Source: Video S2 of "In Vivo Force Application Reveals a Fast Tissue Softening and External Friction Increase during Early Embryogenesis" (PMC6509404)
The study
The authors put a single magnetic microparticle into one cell of a living Drosophila embryo, pull on it with an electromagnet, and use the bead displacement and the deformation of the surrounding tissue to measure tissue mechanics during cellularization, before gastrulation.

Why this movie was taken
It shows the basic force experiment in untreated embryos expressing Resille-GFP (green, used to see cell outlines). Left panel: early cellularization (more than 16 min before gastrulation); right panel: late cellularization (less than 16 min before). The round magenta to whitish object is the 4.5 µm bead, seen by its autofluorescence and coated to attach to the apical membrane. A purple arrow marks when a force of about 115 pN is applied; force steps last 65 s. Spinning disk confocal, surface view of the blastoderm; the methods give one stack every 5 s, but the movie's frame interval is not stated and no clock is visible in the frames supplied. Scale bar 10 µm.

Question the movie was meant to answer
How do the bead and the surrounding cells respond to the same local force at the two stages?

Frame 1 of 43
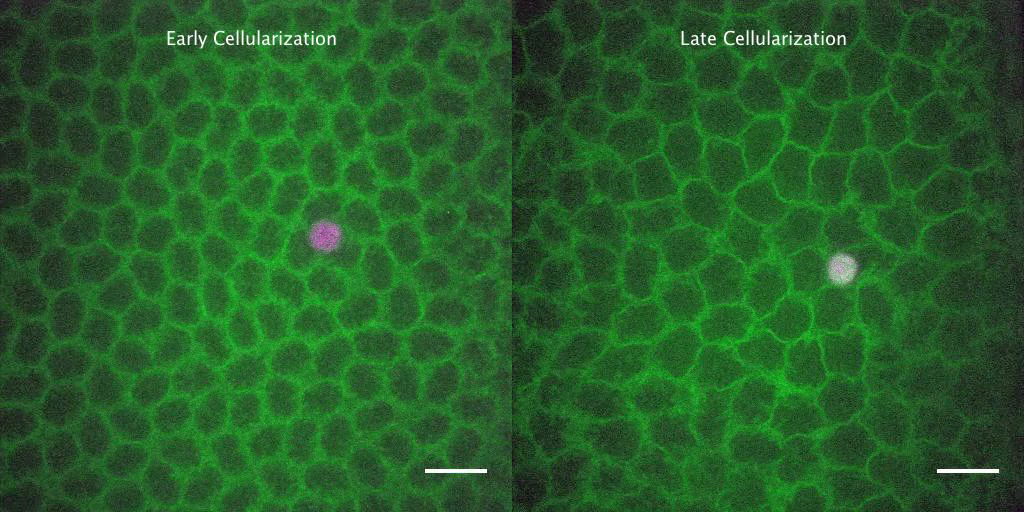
These are two Drosophila blastoderms in the middle of cellularization, when the syncytial embryo turns a layer of cortical nuclei into an epithelium. Membrane furrows grow inward between neighbouring nuclei, with actomyosin at their leading edges and microtubules caging each nucleus. Until the furrows close, each forming cell stays open to the yolk at its base, so the sheet's mechanics could depend on apical cortex, lateral membranes, cytoskeleton and shared cytoplasm.

Resille-GFP outlines a continuous mosaic in both embryos. The early cells have rounded, dark interiors, probably largely nuclei, separated by broad, hazy signal. The late cells are more polygonal, with thinner, sharper borders in many places, consistent with better-defined lateral membranes, although a different focal plane could contribute.

Each embryo carries one bead, nearly as wide as a cell and coated to bind the apical membrane from within. No force arrow is shown, and the cells around the beads are not visibly drawn out in one direction, so this is the resting reference. The coming pull of about 115 pN will test how far the attached surface yields, how widely neighbours share the load, and how much springs back. Elastic structures should recoil, whereas viscous flow or cytoskeletal remodelling should leave lasting displacement.

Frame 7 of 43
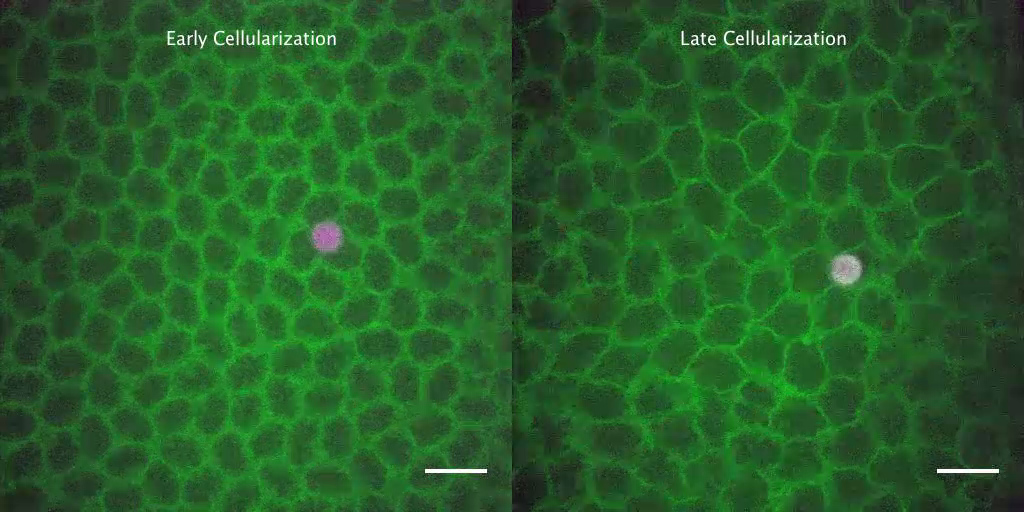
Both blastoderms stay close to mechanical rest. No force arrow has appeared, and each bead creeps by only about half a micrometre or less, roughly a tenth of its diameter, with no sudden step. The surrounding cells keep their neighbours and show no graded stretch pointing along the bead's path. This slow creep therefore gives a baseline for the pull to come. It probably reflects slight tissue drift or active cortical movement, which these frames cannot separate.

The unpulled surface is not static, though. In the late embryo, cell borders bend and shift slightly between frames, including several cells away from the bead, while the mosaic stays intact. Ongoing actomyosin activity and membrane remodelling could produce such fluctuations, although small focal changes and the softened image in the latest frame also alter the outlines. A real force response should stand out as a faster, directed bead displacement, with neighbours dragged along most strongly close to it.

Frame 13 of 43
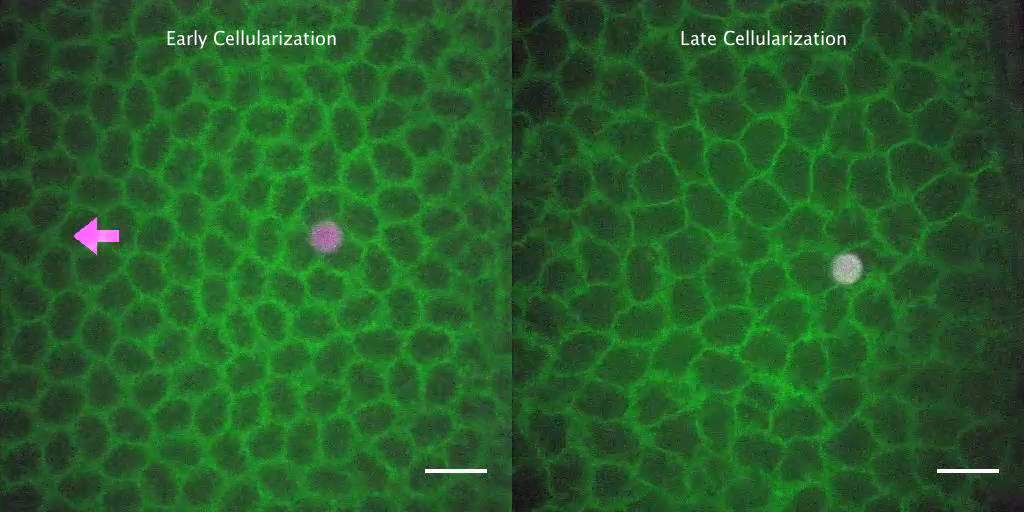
The early blastoderm has just come under load, but its cells have not visibly yielded yet. The force arrow first appears in this frame, pointing along the surface, while the bead sits within about 0.2 µm of its earlier position. Its neighbours keep their shapes and contacts, with no stretch ahead of or behind it. This frame therefore probably catches the start of the pull, before enough time has passed for the attached membrane and underlying cytoplasm to be dragged along. It cannot tell us whether the surface is stiff or viscous, because even a soft, viscous layer would need time to move.

The late embryo shows no arrow and remains the unloaded comparison. Its bead shifts by no more than a few tenths of a micrometre, and its borders still flex slightly without cells exchanging neighbours. Both beads held steady in the run-up, so the early embryo now has a stable zero against which sustained movement along the arrow can be read.

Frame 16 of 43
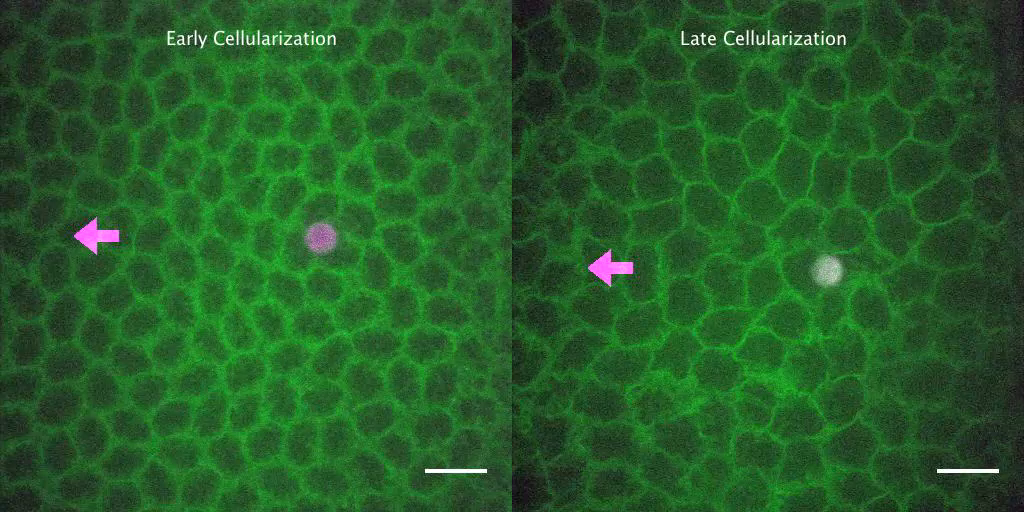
Both blastoderms are now yielding to the pull, the late one much farther. The two beads start moving in the same interval, although the late arrow appears one frame later, so the stagger probably does not reflect a slower tissue response.

The late bead moves steadily along the force, about 1 µm per frame and roughly 3 µm in all. It closes on the leading border of its cell, while that border and the next few cells shift by about 1 µm or less. Borders behind the bead are drawn toward it, and distant cells barely move. The late bead is therefore straining its own cell more than it carries the sheet, with no neighbour exchange visible.

The early bead gives a small but clear response of about 0.8 µm: a step of 0.5 µm in one frame, then about 0.15 µm per frame. Its neighbours keep their shapes but travel with it by 0.3–0.5 µm, and even distant cells shift slightly the same way. The early bead thus pulls on a larger, better-coupled patch of surface, although a small shift of the whole embryo could add to the distant motion.

This suggests a softer, more local response around the late bead, perhaps from a more compliant apical cortex or a changed cytoskeleton. Weaker coupling could also let the late bead slip through cytoplasm. Its still-steady motion cannot yet separate elastic stretch from flow; recoil after release would help.

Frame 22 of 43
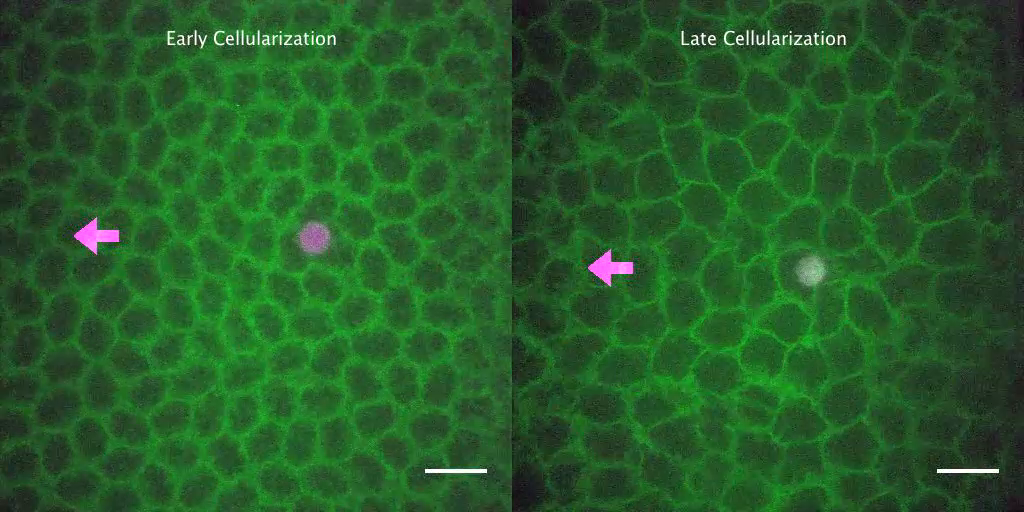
The late embryo is still yielding to the pull but is now resisting it more. Its bead advances another 2.8 µm or so, yet slows from about 1 µm per frame to roughly 0.4 µm, without reaching a plateau. If the force is constant, this suggests that an elastic structure, perhaps apical cortex and attached membranes, is taking up load while viscous flow or remodelling allows further creep. The bead also dims and blurs as it goes, so it probably moves partly in depth, and its path along the surface may understate how far it is displaced.

The leading border of its cell moves forward by only about 0.8 µm, so the bead continues to strain its own cell more than it carries the sheet. Faint, diffuse Resille-GFP streaks trail behind it, possibly membrane drawn toward the bead, and cells farther to the sides stay nearly in place.

The early bead adds about 1 µm along the force at a slow, even pace of less than 0.2 µm per frame. The cells next to it advance with it by 0.3–0.5 µm, and cells tens of micrometres away by about 0.2 µm, without visible change of shape. The early surface is therefore stiffer on the scale of one cell but shares the load widely, as expected if neighbours are well coupled and slide easily.

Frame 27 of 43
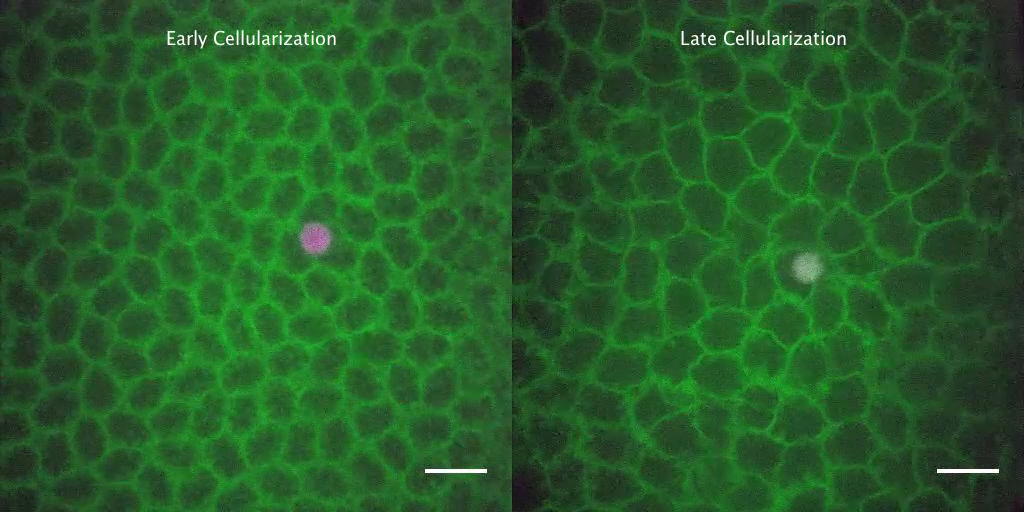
Both blastoderms have now been released and begin to spring back, showing that part of the work done by the magnet was stored elastically. Before release, the late bead advanced only about 1.3 µm more, slowing to roughly 0.2 µm per frame. This fits rising elastic resistance with residual creep. The leading border had itself been pushed forward by more than 2 µm in all and still lies ahead of the bead, so the bead has not visibly jammed against it, though material in between could be compressed.

Once its arrow disappears, the late bead retreats about 0.5 µm in one frame, a small part of its nearly 7 µm excursion. The early bead, which had nearly stalled, returns by a similar distance after travelling only about 2.2 µm, so it recovers a larger fraction so far. Its neighbours, carried about 1 µm along the force, start back in the same frame, so the early sheet as well as the bead's own cell had been storing strain. Stretched cortex and attached membranes probably drive this recoil, while cytoplasmic drag slows it. One frame cannot show how much displacement is permanent. Neighbours keep their contacts in both embryos.

Each arrow lasts 13 frames, matching 65 s at about 5 s per frame, so loading times appear equal and cannot explain the late embryo's larger displacement.

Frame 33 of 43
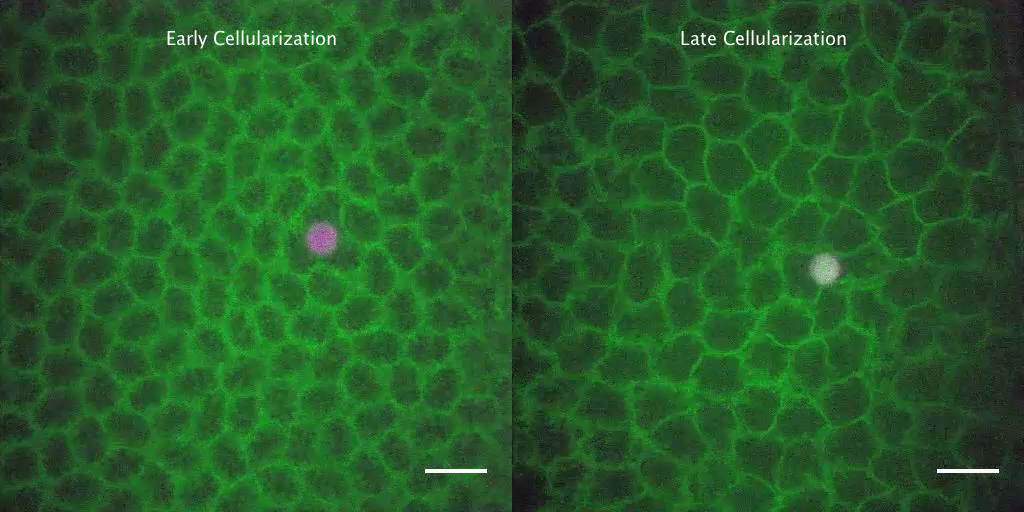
Both blastoderms keep recoiling with no magnet force shown, so stored elastic tension is pulling the beads back against viscous drag. The late bead returns about 2.9 µm over these frames, fast at first (roughly 0.7 µm per frame), then slowing to about 0.2 µm or less. It also sharpens again, so its excursion in depth is probably reversing too. A gradual, slowing return fits a strained apical cortex and attached membrane relaxing through cytoplasm, rather than a bead freed to drift. The leading border of its cell moves back as well, by a little over 1 µm, and more space opens between it and the bead while cells keep their contacts.

The late bead has now recovered about half of its nearly 7 µm excursion, whereas the early bead has regained about 1.5 of 2.2 µm, lately at an even 0.15 µm per frame. The early bead does not return alone: the cells beside it travel back about 0.8 µm from their most displaced position, and distant cells follow by a few tenths of a micrometre. The early surface therefore deforms less and recovers sooner, as a connected sheet. The late embryo's remaining offset probably reflects viscous flow or cytoskeletal turnover during the pull, but incomplete relaxation remains possible.

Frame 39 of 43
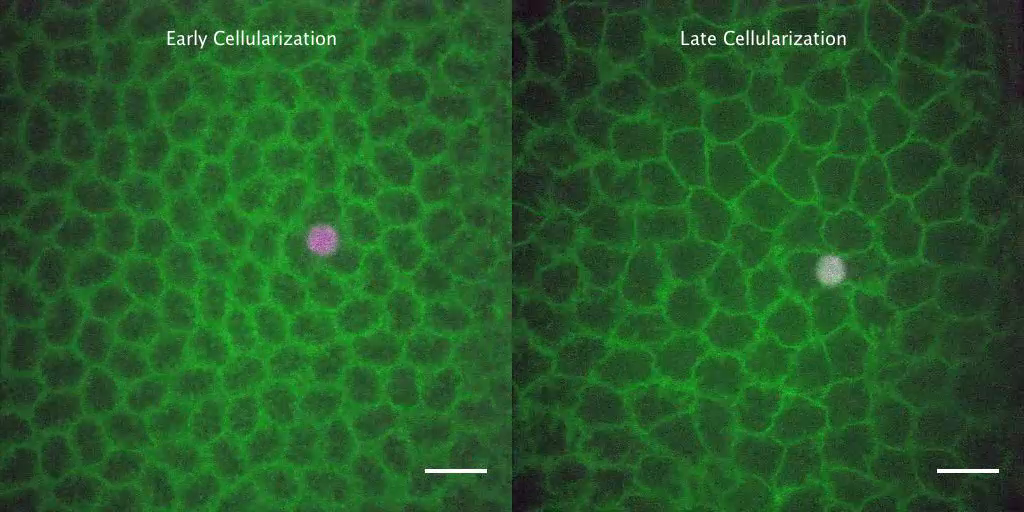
The late embryo is still slowly releasing stored elastic strain, while the early one has essentially finished its return. After little movement at first, the late bead goes back about 1 µm more, averaging under 0.2 µm per frame and continuing to slow. The cells around it keep their contacts and show no comparable shift in the same direction, so the bead is mostly moving within its own cell and is not riding on sheet drift. The early bead moves only about 0.2 µm, within its resting creep.

About 60 s after release, at the inferred 5 s per frame, the late embryo has recovered roughly 60% of its excursion. Some of the offset I had attributed to flow or cytoskeletal turnover was therefore delayed elasticity, though a permanent part probably remains. A softer elastic restraint working against similar cytoplasmic drag would explain both the larger displacement and the longer recoil. Higher viscosity alone would slow the recoil but not enlarge the displacement.

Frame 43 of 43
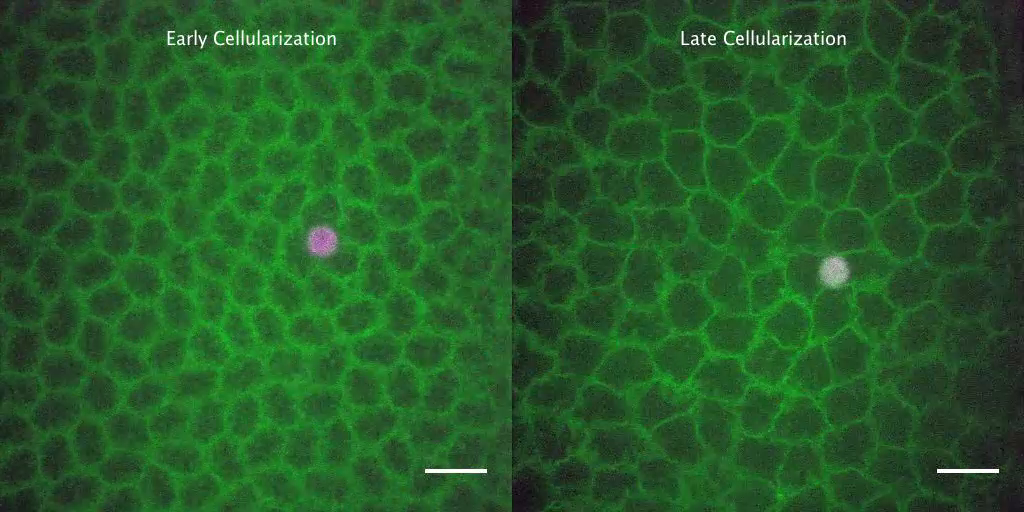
The late blastoderm is still giving back stored strain, very slowly. Its bead moves about another 0.6 µm, near 0.15 µm per frame, while nearby junctions stay within a few tenths of a micrometre and no neighbours are exchanged. That brings recovery to roughly 70% of the nearly 7 µm excursion, with about 2 µm outstanding. The leading border of its cell is back to within about 0.3 µm of its place before the pull, so most of what remains lies inside the cell, between the bead and its own border. The bead has not clearly stopped, so slow elastic return and lasting remodelling still cannot be separated, and part of the remainder may not be permanent.

The early bead moves only about 0.2 µm. It too has regained roughly 70%, ending about 0.6 µm short, but the cells around it and farther off have also drifted several tenths of a micrometre in the direction of the earlier pull. Much of the early offset may therefore be tissue drift and not retained strain.

Together, the two embryos suggest a surface that yields more, and more locally, late in cellularization. Actin or microtubule reorganization could cause this, but Resille-GFP shows neither. Changed friction, bead attachment or depth could also contribute. A later study argues that an early bead may also touch the stiff basal side of the still-short cells (PMC10584372). This is one embryo per stage.

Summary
During cellularization, membrane furrows partition a shared cytoplasm into cells. Cortex, membranes and cytoskeleton store force elastically, while cytoplasmic drag and remodelling slow the response. The movie shows no clock; times assume 5 s per frame.

For the first minute both blastoderms kept their cell contacts, with beads creeping by less than 1 µm. Both beads began to move along the force at about 60–65 s, although the two arrows are one frame apart, and each pull lasted 65 s. The early bead moved about 2.2 µm, including a 0.5 µm first step, and its cells moved with it. The late bead moved nearly 7 µm, slowing from about 1 to 0.2 µm per frame as elastic resistance built up, and partly left focus. Its leading border advanced only about 2.4 µm, so strain concentrated in and near its own cell.

After release at about 125–130 s, both beads recoiled. By 210 s each had regained about 70%: the late bead was still moving, about 2 µm short, and the early bead had settled about 0.6 µm short, partly through tissue drift.

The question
Under the same local force, the late embryo yields about three times farther than the early one and takes longer to recoil. Compare frames 13 and 26 for loading, and 33 and 43 for recovery. The spread of the response differs too. Early cells keep their shapes, but the nearest ones travel about 0.7–1 µm, up to nearly half the bead's displacement, and cells more than 20 µm away still move about 0.5 µm, returning partly after release. Late cells nearest the bead move about 1–2 µm, at most about a quarter of its displacement, and to the sides this fades almost to nothing beyond about 14 µm. Some of the early distant motion could be a shift of the whole embryo, though it follows the force on and off. Both responses are viscoelastic, with creep under load and partial return afterwards.

The movie answers clearly for displacement in these two embryos, but only partly for mechanism. A softer, more locally anchored late surface fits. Companion cross-sections show a thick, microvillus-rich apical layer early that has thinned late, which could change friction against the vitelline envelope. Companion pulls give about 1.9 and 9.4 µm (early, late) with the Rho-kinase inhibitor Y27632, but 4.2 and 6.0 µm with Colcemid, so microtubules matter more than myosin activity for the stage difference, in one embryo per condition. A later study instead argues that early beads touch the stiff basal side of short cells, and that microtubule loss keeps cells short (PMC10584372). One embryo per stage cannot establish a general change or its timing.

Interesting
First, faint Resille-GFP streaks trail the late bead around frame 22. They could be membrane folds or tethers pulled from the rear border, supplying a membrane reserve. My confidence is low, since the bead itself leaves focus and a focal change could reveal existing folds. Volume imaging with membrane and F-actin markers during pulling would test this.

Second, the late recoil has a fast phase and a slow tail (frames 33–43), and by the end the cell's leading border is nearly back while the bead is not. This suggests two relaxation processes, perhaps junctions and cortex first, then slower cytoskeletal or membrane rearrangement around the bead. My confidence is moderate: the surrounding tissue drifts only 0.1–0.3 µm while the bead returns 1.5 µm, but before loading the bead itself drifted about 0.8 µm in the recoil direction. Longer recordings, with actin or microtubules perturbed separately, would help.

Third, late borders bend and fluctuate without load, even away from the bead, about twice as much as early ones. They may be slack or driven by myosin, and slack borders could make the surface more compliant. I am fairly sure of the bending, not its cause. Laser cuts and myosin inhibition could measure border tension and its source.

